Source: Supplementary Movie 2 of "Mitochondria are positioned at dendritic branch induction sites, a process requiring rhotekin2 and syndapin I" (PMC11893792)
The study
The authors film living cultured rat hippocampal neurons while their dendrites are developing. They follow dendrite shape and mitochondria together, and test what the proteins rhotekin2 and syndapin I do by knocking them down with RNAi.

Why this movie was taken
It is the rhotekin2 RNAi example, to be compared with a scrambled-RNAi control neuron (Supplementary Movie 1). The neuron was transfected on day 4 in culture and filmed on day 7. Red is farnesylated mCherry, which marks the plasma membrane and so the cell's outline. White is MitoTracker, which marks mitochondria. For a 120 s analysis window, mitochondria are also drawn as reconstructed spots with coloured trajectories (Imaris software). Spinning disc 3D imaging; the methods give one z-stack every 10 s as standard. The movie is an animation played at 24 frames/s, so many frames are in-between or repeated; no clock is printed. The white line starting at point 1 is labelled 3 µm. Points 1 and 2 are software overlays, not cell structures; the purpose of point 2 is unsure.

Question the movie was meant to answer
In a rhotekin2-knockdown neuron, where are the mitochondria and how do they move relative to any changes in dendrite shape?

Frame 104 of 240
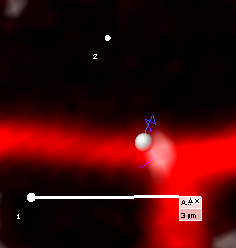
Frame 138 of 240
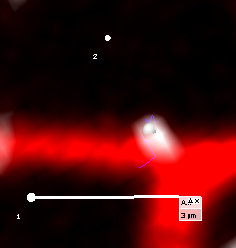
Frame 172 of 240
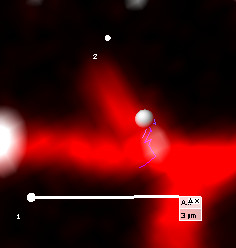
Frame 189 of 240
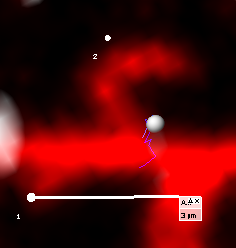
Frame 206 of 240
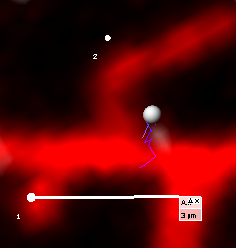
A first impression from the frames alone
At both sites, a one-stack MitoTracker brightening comes about one stack before a protrusion. Seen: the junction mitochondrion is by far brightest at frame 138, and a membrane bulge stands beside it in the next stack (about 155-158). The second MitoTracker body is brightest at frame 172, and a bulge starts near it on the shaft by frame 189. Each body is dimmer once its protrusion is growing. The order and lag, about 10 s at the standard interval, are therefore the same twice. Established: mitochondrial potential, shape and depth can change within seconds, and potential-sensitive dyes respond to all three. Inference: a brief local mitochondrial change (potential, clustering, or calcium uptake during a local calcium rise) may share a trigger with membrane outgrowth. Limits: there are only two events, the second body is cut by the field edge and may belong to another cell, and control mitochondria also vary more than twofold.

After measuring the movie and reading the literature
Mitochondrial flashes before two sprouts look like chance
In this movie two mitochondrial spots were brightest just before nearby dendrite sprouts became visible, but only one was a single-step flash, and the same order was absent at all three sprouts in the other movies under the main test, so a link is not supported.

Tests first. The decisive one, full-depth signal on raw stacks, cannot be run. The test that could be run, comparing the signal one image before onset with shuffled images at five sprouts in four movies, gave no association: p=0.32 to 0.54 for onsets at 15-50% of the protrusion rise, and 0 of 3 sprouts outside this movie show the order. Two results go the other way. The two selected events alone give p=0.005, though pair and lag were picked after viewing. With a late 75% onset, Movie 1 also has a 1.54-fold rise one image before, and the five-event p is 0.075.

What is seen here. At the junction, the body's signal goes 141k, 241k, 133k, peaking at frame 138, and membrane above the shaft appears in the next image (15.3 to 78.1). Its outline grows from 990 to 1584 pixels and the overlay sphere becomes partly buried. The left body has the right order but is not a one-stack event: it climbs 7k, 39k, 49k, 211k and is still at 169k when the lower sprout first shows at frame 189. It is cut by the field edge, clipped, and taller than the shaft, so it may belong to a neighbour. The sprout arises about 0.4 um beyond its visible edge. The authors list this sprout as having no mitochondrion at its centre.

Flickers of this size are not special to the image before a sprout. Of nine jumps of 1.5-fold or more at the five sites, two come one image before onset, both from the selected pair. Control Movie 3 has jumps of 1.62, 2.04 and 2.44-fold at five and three images before, and at, its sprout. One of the nine (frame 224 here) may be a sphere artefact. Two edge bodies in this movie also flicker with no visible sprout.

The best reading is chance timing of ordinary fluctuation, about 85%. Its cause is untested. A change in depth or shape fits the altered outline, and a referee noted brightness fluctuations from focus shifts in the paper's videos; but shaft width shows no gross defocus at 138, so any shift would have to be local. Potential and calcium were not measured.

The figures on this experiment (4-8, Supplementary 13 and 14) plot mitochondrial position, motion and sprout frequency, not brightness over time. The nearest work shows calcium rises and Cobl accumulation before protrusions (PMC4559358). A mitochondrial flash before a sprout would be new, but one clean event among five sprouts does not establish it.

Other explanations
1) Local mitochondrial potential, calcium or clustering change sharing a trigger with outgrowth. For: right order at 2 of 2 sites here; calcium rises can precede dendritic protrusions in hippocampal neurons (PMC4559358). Against: 0 of 3 other movies; left event gradual. Not measurable here. About 4%. 
2) Genuine dye fluctuation in the mitochondrion, unrelated to sprouting. For: single-mitochondrion TMRM fluctuations occur in cultured hippocampal neurons (PMC3587568). Against: different dye; MitoTracker Deep Red was loaded 5 min and washed. About 10-20% as cause of the junction flash; it is compatible with chance timing. 
3) Left body belongs to a neighbouring cell. For: taller than the shaft, edge-cut; referee raised this concern in general. Against: it overlies the shaft. Cannot tell; about even. 
4) Animation blending or repeats: rejected, images are held without interpolation. The first volume image is held to frame 52 while the sphere moves at 36, so sphere and volume may be out of step; sphere positions are not used as evidence for timing.

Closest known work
Nearest: PMC4559358 (opened): local calcium rises and Cobl accumulation precede dendritic protrusions in hippocampal neurons. Same idea of a local signal before a sprout; no mitochondrial brightness in the passages read. 
PMC8282341 (opened): syndapin I, Cobl-like, Cobl and calmodulin maxima in the six 10 s frames before protrusion, with control regions; same timing design, different molecules. 
PMC11893792 (source, opened): mitochondrial position, not brightness, before sprouts. 
PMC3587568 (opened): spontaneous TMRM fluctuations of single mitochondria; not tied to sprouts. 
PMC3981180, PMC5331265 (abstracts only): mitochondrial pH flashes; not tied to sprouts. 
What would be left as new is a mitochondrial flash timed before a dendritic sprout; seven searches gave no such report, but the evidence here does not establish it.

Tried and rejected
Could not be run: full-depth integration on raw stacks; potential or calcium measurement; deciding which cell the left body belongs to. 
Run now: image-shuffle test of signal one image before onset, 5 sprouts in 4 movies. All five: p=0.40, 0.54, 0.32, 0.075 for onset at 15, 25, 50, 75%. Three independent sprouts: p=0.94, 0.98, 0.88, 0.28. The two selected events: p=0.005, 0.006, 0.005, 0.059. With five sprouts it could miss a weak or occasional effect; it does detect the visible pair. The null shuffles images freely and does not model trends (Movie 4 rises steadily). In Movie 4 the body is well off the sprout base, so that comparison is weak. Signals are rendered, clipped and include the spheres. 
Rejected: interpolated frames; gross whole-field defocus at 138 (not tried on a known defocus); field-wide MitoTracker gain at 138 (corner bodies flat or falling); bleaching, which cannot give a rise then fall.

